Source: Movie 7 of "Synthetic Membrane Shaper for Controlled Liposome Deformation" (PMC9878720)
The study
The authors shape cell-free liposomes using DNA nanostars attached to the membrane by cholesterol-linked oligonucleotides, with an osmotic difference across the membrane. They then use these liposomes to study how purified bacterial proteins bind curved membranes.

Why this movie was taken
It is part of the tests with Dynamin A (DynA), a Bacillus subtilis dynamin-family protein. The liposome is a stomatocyte: an outer vesicle whose membrane folds inward to form an inner vesicle, the two joined by a narrow neck. Nanostars are on the inner-solution side and DynA on the opposite side of the membrane; 5% negatively charged DOPG lets DynA bind. Magenta is fluorescent lipid; green is labelled DynA (Alexa Fluor 488), so overlap looks whitish. Single panel, spinning disk confocal plane across the stomatocyte, 1 image/s, 141 frames. No scale bar or clock is visible; stomatocytes in the study average about 13 µm across outside and 5 µm inside. It is not stated whether the focus is moved during the recording.

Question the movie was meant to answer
How is DynA distributed over the membrane of a stomatocyte?

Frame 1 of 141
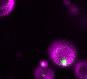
The system is a cell-free membrane: a single lipid bilayer folded into a vesicle within a vesicle, with a narrow neck joining the two. DNA nanostars anchored by cholesterol on the inner-solution side, together with the osmotic difference, favour this shape. DynA, added on the opposite side, can reach the liposome's outer surface and, while the neck is open, the neck channel and the lining of the inner vesicle. It can bind because of the negatively charged DOPG. In B. subtilis, DynA is linked to membrane remodelling and fusion, and it works from the cytosol, so a constricting division septum would place it inside a neck in a similar way. The experiment asks whether DynA spreads over all accessible membrane or prefers the strongly curved neck.

DynA is already unevenly distributed on the most complete liposome in view: one compact, intense cluster overlaps the lipid at its edge, while the remaining membrane carries little detectable protein. That fits enrichment at a neck, but the neck is not resolved, and an aggregate or a small attached vesicle could look the same. The lipid signal fills the liposome as a diffuse disc without a clear inner ring, so this plane probably grazes the membrane and does not yet establish the stomatocyte shape.

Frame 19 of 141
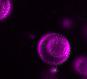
The liposome now shows the vesicle-in-vesicle architecture the first plane left unclear: the outer membrane encloses an inner vesicle set off-centre, with a crescent of lumen on one side and the two membranes nearly touching on the other. The section also widened over the first fifteen seconds or so, as expected if the plane moved toward the liposome's middle. The stomatocyte's neck would be expected where the membranes meet, although no opening is resolved.

DynA stays concentrated in a compact cluster whenever it is detected on this liposome. Within about five seconds the cluster swung some 80° around the rim to the side where the inner vesicle meets the outer membrane. It then came and went there: almost lost at 6 s, back at 7 s, faint at 8–10 s, bright again at 11–13 s, then briefly lost, weakly present and gone by the latest plane. Each return is at that contact, which strengthens the neck interpretation, but an attached vesicle or aggregate remains possible. The changing membrane outlines suggest that rotation, drift or refocusing carried the cluster through the plane; repeated unbinding and rebinding seems less likely. Both membranes otherwise carry little detectable DynA, so charged lipid alone does not produce an even bright coat. A smaller neighbouring liposome also bears a discrete DynA spot, but its local shape is unclear.

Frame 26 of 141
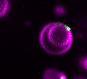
DynA is now most concentrated where the inner vesicle abuts the outer membrane, the place a stomatocyte's neck should lie. After three or four seconds without a detectable cluster, it reappears about 45° further round the rim than it was last clear, and the inner vesicle's contact with the outer membrane has moved by a similar angle. The inner membrane sharpened from a blurred disc into a ring, then the cluster brightened over about three seconds; in the latest plane the ring's outline seems to merge with the rim beside it. This strengthens the neck reading, although the opening remains unresolved. Because the section changed and the liposome turned at the same time, the neck region probably came into plane; rapid recruitment to the same moving site is less likely.

DynA coming from the outside solution would sit within the neck channel, not wrapped around it as classical dynamin wraps a tubule. Saddle curvature could favour its assembly there, or DynA, known to tether membranes in vitro (PMC8844932), could bridge the closely spaced walls. The rest of both membranes stays nearly bare. The neighbouring liposome keeps a compact DynA cluster at its edge, so localized accumulation is not unique to this stomatocyte.

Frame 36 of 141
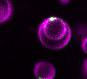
The DynA cluster now moves with the stomatocyte's architecture, the best evidence so far that it sits at the neck. It stays on the upper-right rim for about seven seconds, then swings to the top in about three, and the inner vesicle's contact with the outer membrane shifts the same way, leaving the lumen crescent on the opposite side. The two angles do not match exactly, so tilt or a changing section may contribute. A loosely attached aggregate would have little reason to track this contact, though one fixed there remains possible.

The turn is probably driven by flow: a liposome of typical size should rotate only a few degrees thermally in that time, and surrounding liposomes shift too. Sliding of DynA through the bilayer seems less likely.

Continued visibility, without spreading along either membrane, points to a stable assembly. The inner vesicle remains enclosed, so DynA causes no visible collapse of the fold, but whether the neck is open or sealed remains unresolved.

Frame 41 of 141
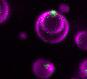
The stomatocyte now holds its DynA cluster facing one way for about five seconds, and its section comes close to the neck's axis. The inner and outer membranes converge on both sides of the cluster, with the lumen crescent widest directly opposite. In the latest plane the lipid contour looks interrupted beneath DynA, as expected where the inner membrane turns out into the outer one. This is the clearest neck-like profile so far, though the strong DynA signal could hide thin membrane and an open channel cannot be confirmed.

DynA sits partly outside the lipid contour for several seconds before overlapping it again. It may be plugging the neck's mouth as a multilayered assembly, but the liposome is drifting, so a delay between channel exposures could cause the same offset. The brief broadening of the cluster is not evidence of spreading.

The smaller liposome below again shows DynA, now beside a lipid-rich patch, possibly a fold or attached vesicle. That would fit a preference for local membrane structure.

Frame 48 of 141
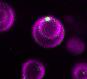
DynA remains a compact assembly at the junction between the inner vesicle and outer membrane for all seven seconds, while the stomatocyte drifts and keeps its lumen crescent opposite. Free membrane-bound protein typically diffuses micrometres in this time, so a patch that neither spreads nor leaves a trail is probably held by DynA self-assembly, by the neck's geometry, or both. Individual molecules could still exchange unseen.

The outward offset noted earlier now looks less meaningful: DynA lies mainly on the inward side of the lipid overlap in some later frames, then overlaps the rim again. Drift between channel exposures explains this better than a plug protruding from the mouth. The apparent lipid gap is not consistent either, so the neck's opening remains unresolved.

In the latest plane the inner ring blurs and haze fills the crescent, which suggests the section or tilt has changed, not that the fold is collapsing. A neighbouring liposome shows a small DynA spot inside its ring, possibly a neck seen face-on, though an internal aggregate would look similar.

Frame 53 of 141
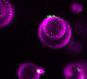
The stomatocyte keeps its fold while its DynA assembly probably tips out of the plane. The inner ring blurred in the last note sharpens again within a second, confirming that the fold had not collapsed. DynA stays compact and strong at the inner-outer membrane junction for four seconds, during which cluster and inner-vesicle contact drift about 20° the same way. It then drops within one second to two faint spots just outside the rim. Bleaching should be more gradual, and disassembly would have to be abrupt. The inner membrane now looks like a nearly complete ring, as expected if the section has slipped off the neck. The paired spots could be two sides of a collar, but one frame, with drift between channel exposures possible, cannot show that.

On the liposome below, DynA comes into view at the base of a small lipid-rich protrusion one second before the signal on the stomatocyte drops, so the two changes need not share a cause. If the protrusion is a bud, its neck would be another curved site; if it is a separate vesicle, DynA may be tethering it.

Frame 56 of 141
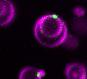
The DynA assembly survived its brief disappearance: one second later it is back as a single strong cluster at the junction between the inner and outer membranes. So quick a recovery favours a passing change of section over disassembly and re-recruitment, and because the paired spots do not recur, the collar suggested last time loses support.

The cluster then travels about 30° along the rim in two seconds while staying compact. The lumen crescent shifts only slightly the same way, so the liposome is probably turning or tilting about its neck; sliding of the whole assembly over the membrane is less likely but not excluded. As the cluster passes the top, both membranes converge on its flanks and lipid signal beneath it is weak, again resembling a neck whose mouth is occupied by DynA. An open channel remains unresolved.

On the neighbour below, DynA fades and returns exactly where a now rounded lipid-rich body meets the larger liposome, consistent with a bud neck or a tethered vesicle contact.

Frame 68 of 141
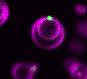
The stomatocyte keeps its DynA assembly at the neck region even when the protein is mostly out of view. Within two seconds DynA falls to a faint patch where the inner and outer membranes converge and stays mostly weak for roughly eight seconds, broken by one partial recovery about halfway that lasts a single second. It then returns as a compact, intense cluster at that same contact. Recovery to high brightness argues against bleaching, and the lingering, flickering patch suggests a defocused assembly. Rapid loss and re-recruitment is less likely but not excluded.

The membranes' outlines hardly change meanwhile, so a small tilt is probably enough: on a typical 13 µm stomatocyte, 10° would move a neck near the focal plane by about 1 µm, comparable to a confocal section. The lumen crescent remains opposite, and the inner vesicle neither detaches nor unfolds. In the latest plane the inner contour fades beneath DynA, as a neck would predict, but no channel is resolved.

On the neighbour below, DynA again returns with the lipid-rich body at the liposome's edge, supporting a persistent local association without distinguishing a bud from a tethered vesicle.

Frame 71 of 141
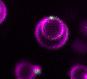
The stomatocyte keeps its DynA at the neck region while that site probably passes partly out of plane again. The cluster stays compact for one second, thins to a faint smear along the rim, then returns as a smaller, weaker spot where the inner and outer membranes converge. Meanwhile the inner vesicle's contour sharpens and the lumen crescent reaches further up one side, so the section through the fold has changed. This favours tilt or drift over net loss of DynA. Faint overlap along the rest of the rim and the inner membrane is too patchy to count as spreading.

On the neighbour below, DynA is nearly absent, then returns strongly with the lipid-rich body, but on that body's side rather than at its junction with the liposome. This weakens my earlier bud-neck reading; a protein-bearing attached vesicle or aggregate fits at least as well. Another neighbour has a lipid-rich spot without detectable DynA, so dense lipid alone does not explain the protein's accumulation.

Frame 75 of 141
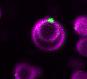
The stomatocyte's DynA assembly is still intact at the neck region: the weak spot of the last note regains a strong, compact signal within one second and stays bright for the next three. This again favours a passing tilt over protein loss. The cluster rocks by nearly 20° along the rim, to one side and back within about two seconds, with no lasting displacement, so wobble of the drifting liposome or a delay between channel exposures is more likely than DynA travelling over the membrane. In the latest plane, DynA overlaps little lipid and lies between the converging membranes. That fits protein within a neck, though a channel is still not resolved. The crescent opposite persists, so the fold is stable.

On the neighbour below, DynA disappears a second before the lipid-rich body blurs. DynA therefore probably occupies only part of that body, weakening a simple bud-neck reading further. A liposome newly in view beside the stomatocyte carries only faint overlap at its edge.

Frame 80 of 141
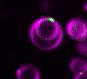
The stomatocyte's DynA assembly persists at the neck region and remains associated with membrane. For three seconds the cluster coincides with lipid where the inner and outer membranes converge, then it becomes compact and protein-dominated again before overlapping lipid once more. The low lipid overlap in my last note was therefore not a stable sign of protein lying inside a neck channel. The assembly drifts slightly one way along the rim, then swings back about 15° in the final second, while the lumen crescent stays opposite. Wobble or exposure delay explains this better than sliding.

The liposome beside it carries more than the faint overlap I described: a discrete DynA spot moves around its edge, smears over its face and is lost, probably as the liposome rolls. Without an inner ring, a neck there cannot be identified. Elsewhere, a small DynA-lipid spot now lies where two liposomes appear to touch. DynA's known tethering activity could place it there, but a small aggregate or chance overlap would look alike.

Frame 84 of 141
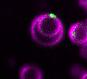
The stomatocyte keeps its DynA in one compact assembly at the neck region, and its section again gives a neck-like profile. In the latest plane the inner membrane forms a cup whose sides approach the outer membrane on either side of DynA, while its far wall is sharply outlined across the lumen crescent. This is the outline expected if the inner membrane turns out into the outer one beneath the protein, though strong DynA signal may hide thin membrane and no channel is resolved.

The assembly rocks by only about 10° along the rim with no net displacement. It lies slightly outside the lipid for a second or so, then overlaps it again, so drift between exposures still explains this better than DynA leaving the membrane.

The DynA-lipid spot near the two touching liposomes lasts about three seconds, then is lost as they shift and one blurs. That brief association cannot distinguish tethering from a passing aggregate. On the liposome beside the stomatocyte, DynA is only faint speckle for three seconds, then a broad patch about half as bright as the stomatocyte's cluster appears at the edge facing the stomatocyte. Rolling of that liposome could have brought it into plane; one frame cannot exclude new binding.

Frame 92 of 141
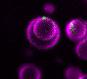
The stomatocyte turns with its DynA assembly still at the neck region. Over about four seconds the compact cluster moves roughly 20° along the rim, and the inner vesicle's contact with the outer membrane shifts the same way, moving the lumen crescent around opposite. That shared movement again favours rotation of the whole fold over DynA sliding through the bilayer.

DynA then nearly vanishes for two seconds, first while the inner ring is still sharp and then as its contour blurs, and returns as a smaller, dimmer spot about 35° back along the rim. The inner contact swings part of the way back too and its ring sharpens, so tilt and turning probably took the neck out of the section and brought it only partly back. Some protein loss cannot be excluded from the dimmer spot alone.

On the liposome beside it, DynA brightens on a lipid-rich stretch of edge until it matches or exceeds the stomatocyte's own cluster, then weakens and becomes patchy. Folded or doubled membrane could explain this, but no neck is resolved there.

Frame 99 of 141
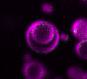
The stomatocyte turns until its DynA assembly is mostly undetectable, yet the fold stays intact. The cluster remains compact at the neck region for one second and fades to a faint patch the next. For the last five seconds it leaves almost no signal, apart from one weak patch at about the middle of that gap, roughly 30° further along the rim. The inner vesicle's contact swings to the same side then, and the lumen crescent shifts from one flank, across the base, to the other, so even the brief weak signal appears at the contact. Tilt probably carried the neck mostly out of plane. DynA on the neighbouring liposome still reaches high brightness after this loss, which argues against field-wide bleaching. Local disassembly cannot be excluded until a bright cluster returns, but the inner vesicle shows no detachment or unfolding without strong DynA in this section.

On that neighbour, DynA and lipid repeatedly coincide in a spot that shifts along the edge, vanishes, then returns dimmer, as a rolling liposome would show.

A small vesicle drifts up to the stomatocyte's outer membrane and seems to touch it for about two seconds, then separates slightly. No DynA accumulates there, so neither tethering nor fusion is evident.

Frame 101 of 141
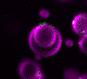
The stomatocyte's DynA begins to come back into detection at the neck region, which supports tilt over loss in my last note. One second on, weak overlap with lipid lines the top of the rim, where the inner vesicle abuts the outer membrane. A second later a dim patch lies there, slightly outside the lipid, with fainter speckle along one flank. The liposome is drifting, so the outward offset may come from exposure delay. The signal is far below its earlier brightness and diffuse, as expected from an assembly still mostly out of focus; partial disassembly or slow rebinding would look similar until it sharpens. The fold itself is unchanged, with the lumen crescent opposite.

On the neighbour below, DynA and the lipid-rich body reappear together at its edge, so that association also persists.

The small vesicle beside the stomatocyte has moved further away, confirming that its contact was transient. Another faint lipid body now nears the outer membrane from below, without detectable DynA between them.

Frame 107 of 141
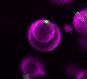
The stomatocyte's DynA assembly returns at the neck region, which argues against the lasting local disassembly left open earlier. After about four more seconds of almost no signal, a small spot appears where the inner vesicle meets the outer membrane, and within a second it is compact and intense. The inner vesicle blurs to a disc during the gap and sharpens to a ring as DynA returns, so the neck probably tilted or drifted out of plane and back. Rapid reassembly at the same site is possible but less economical. A weak spot on the opposite rim lasts only a second or two.

The liposome beside it carries at least two separate DynA accumulations, one on its edge and one shifting across its face, so a single neck cannot explain its pattern.

On the neighbour below, the lipid body that had neared the stomatocyte now seems to adjoin it, without detectable DynA at that contact; DynA sits elsewhere on its edge. Membrane contact alone therefore does not suffice for visible accumulation.

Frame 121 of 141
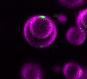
The stomatocyte's DynA assembly again fades and recovers twice at the neck region, most simply because the neck tips slightly out of the section and back. DynA falls to faint overlap within two seconds as the inner vesicle blurs, is intense again by three seconds later, weakens over the next several, then returns as a compact patch along the rim.

In the second fade the inner ring stays sharp. A ring several micrometres across tolerates a small tilt that would remove a small neck-bound assembly, so inner-ring blur is a less reliable guide to tilt than I implied; exchange of some protein remains possible. When bright, DynA shifts about 20° along the rim and back, while the lumen crescent stays roughly opposite, consistent with the whole fold rocking.

A small vesicle seems to touch the outer membrane briefly and then separates, without detectable DynA between them. The liposome beside it again shows shifting DynA spots, so accumulation is not confined to resolved stomatocyte folds.

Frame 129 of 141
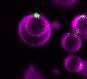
The stomatocyte rocks as a unit, carrying its DynA assembly out and back without losing it. Over about five seconds DynA swings roughly 35° along the rim, mostly in the first second, then returns almost to its starting position within three. The lumen crescent shifts toward the opposite flank and back, though by a smaller angle, so rotation plus some tilt is more likely than sliding.

DynA stays bright throughout. It briefly looks like two adjoining patches, then one again; a collar cut through two sides or motion during exposure could produce this, but it is no evidence of lasting fission of the assembly.

The latest plane gives another strong neck-like profile: inner and outer membranes converge on both flanks of DynA, and the inner contour opens beneath it. DynA probably occupies the neck, although its bright signal may mask membrane and no channel is resolved.

A small vesicle now lies against the outer membrane without detectable DynA between them, again suggesting that contact alone is insufficient.

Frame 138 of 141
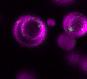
The stomatocyte turns its neck region out of the section again, while the fold itself survives. DynA shifts along the rim over the first four seconds, shrinking and overlapping more lipid, then fades to almost nothing. In the latest plane only weak overlap remains near the inner-outer contact, with faint speckle along both membranes that is too weak to call spreading. The lumen crescent swings toward the opposite flank and the inner ring persists. Smaller neighbours blur into discs meanwhile, so a change in height or focus probably adds to the tilt; disassembly is less likely but not excluded until the cluster returns.

The small vesicle I described as lying against the outer membrane separates within about three seconds, so that contact was transient.

On the liposome beside it, a DynA spot recurs where a smaller liposome adjoins it, reviving tethering as a possibility. Yet DynA stays with the larger liposome as the smaller one blurs, and an inner contour there hints at its own fold, though no neck is resolved.

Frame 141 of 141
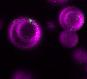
The stomatocyte's DynA assembly returns at the neck region, making the disassembly left open last time unlikely. Within one second it is compact and bright close to where the inner vesicle meets the outer membrane, then over two seconds it moves about 20° along the rim, shrinking and dimming to a small spot. The inner ring stays enclosed, but its contact with the outer membrane does not turn with DynA this time, so the two drift out of register. Tilt of the neck out of the section, with some delay between channel exposures, probably explains this; sliding of the assembly is not excluded.

A small vesicle briefly appears to touch the rim beside DynA, but they separate within a second and DynA stays with the stomatocyte.

The adjoining liposome now shows a clearer off-centre inner contour, strengthening the idea that it is folded too. Its DynA becomes patchy, flashes at another edge, then fades, while the smaller liposome still adjoins it, weakening the tethering reading.

Overall, DynA is not spread evenly: it persists in a local assembly best explained by the stomatocyte neck. The movie does not resolve an open channel, or whether curvature sensing, bridging or self-assembly holds DynA there.

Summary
The system is a single bilayer folded into a vesicle within a vesicle, a shape favoured by nanostars on the inner-solution side and by osmotic imbalance. DynA, on the opposite side, can bind the DOPG-containing outer surface and, through an open neck, the neck channel and the lining of the inner vesicle. DynA was already clustered at the first frame, so its recruitment was not recorded. By about 13 s the fold was clear, with the cluster where the inner vesicle meets the outer membrane. Between about 15 and 25 s, and again from 33 to 35 s, cluster and contact turned together, with the lumen crescent roughly opposite. Across the 89 frames with clear DynA, the cluster's direction matched that of the inner vesicle's displacement to within about 10° (standard deviation). DynA faded and returned at this site repeatedly, including a near-absence from about 93 to 105 s broken by a weak patch at 95 s, and was still there at 140 s. Return to high brightness at the same site favours tilt or focus change over disassembly. The inner vesicle stayed enclosed throughout, with no visible detachment, collapse or unfolding.

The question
DynA is distributed very unevenly: it concentrates in one main compact assembly, best explained by the stomatocyte neck, while the rest of both membranes carries little detectable protein. A faint signal follows the lipid about equally on the outer and inner membranes, but it cannot be told from lipid spillover or image compression, so a thin even layer of DynA is neither shown nor excluded. The movie answers the distribution question clearly for this one liposome, but identifies the neck only in part. Frames 41, 48, 75, 84 and 129 show the cluster where the inner and outer membranes converge; frames 36 and 88 show them shifted together. Frames 107 and 139 show DynA returning there. In another stomatocyte from this study, imaged in lipid alone, a visible neck likewise comes and goes from view. No open channel is resolved, bright DynA may mask thin membrane, and an aggregate fixed at the contact remains possible. The movie cannot separate curvature sensing from bridging or self-assembly.

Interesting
First, DynA stays compact for many seconds without visible spreading or severing of the fold. This could mean a self-assembled scaffold that stabilizes the neck, or one that fills it. In living B. subtilis, DynA is highly mobile but gathers into large, confined assemblies after treatment with a pore-forming antibiotic (PMC8844932), so clustering need not require a neck. I am fairly confident of the persistence, not of the cause. Bleaching DynA alone would test exchange; a small soluble dye outside would test whether the neck is open.

Second, the liposome beside the stomatocyte carries a DynA patch as bright as the stomatocyte's own at frame 88, at least two separate spots by frame 107 and an off-centre inner contour by frame 141. It may have several folds, or DynA may cluster without a neck. Confidence is moderate; fast z-stacks and nanostar-free spherical controls would help.

Third, small vesicles seem to touch the stomatocyte and separate (frames 97–99, 116–118, 129–132) without detectable DynA between them. Brief contact may be too short or too weakly curved for tethering. Confidence is low, because single planes cannot prove contact; vesicles held together for set times, with and without DynA, would test this.

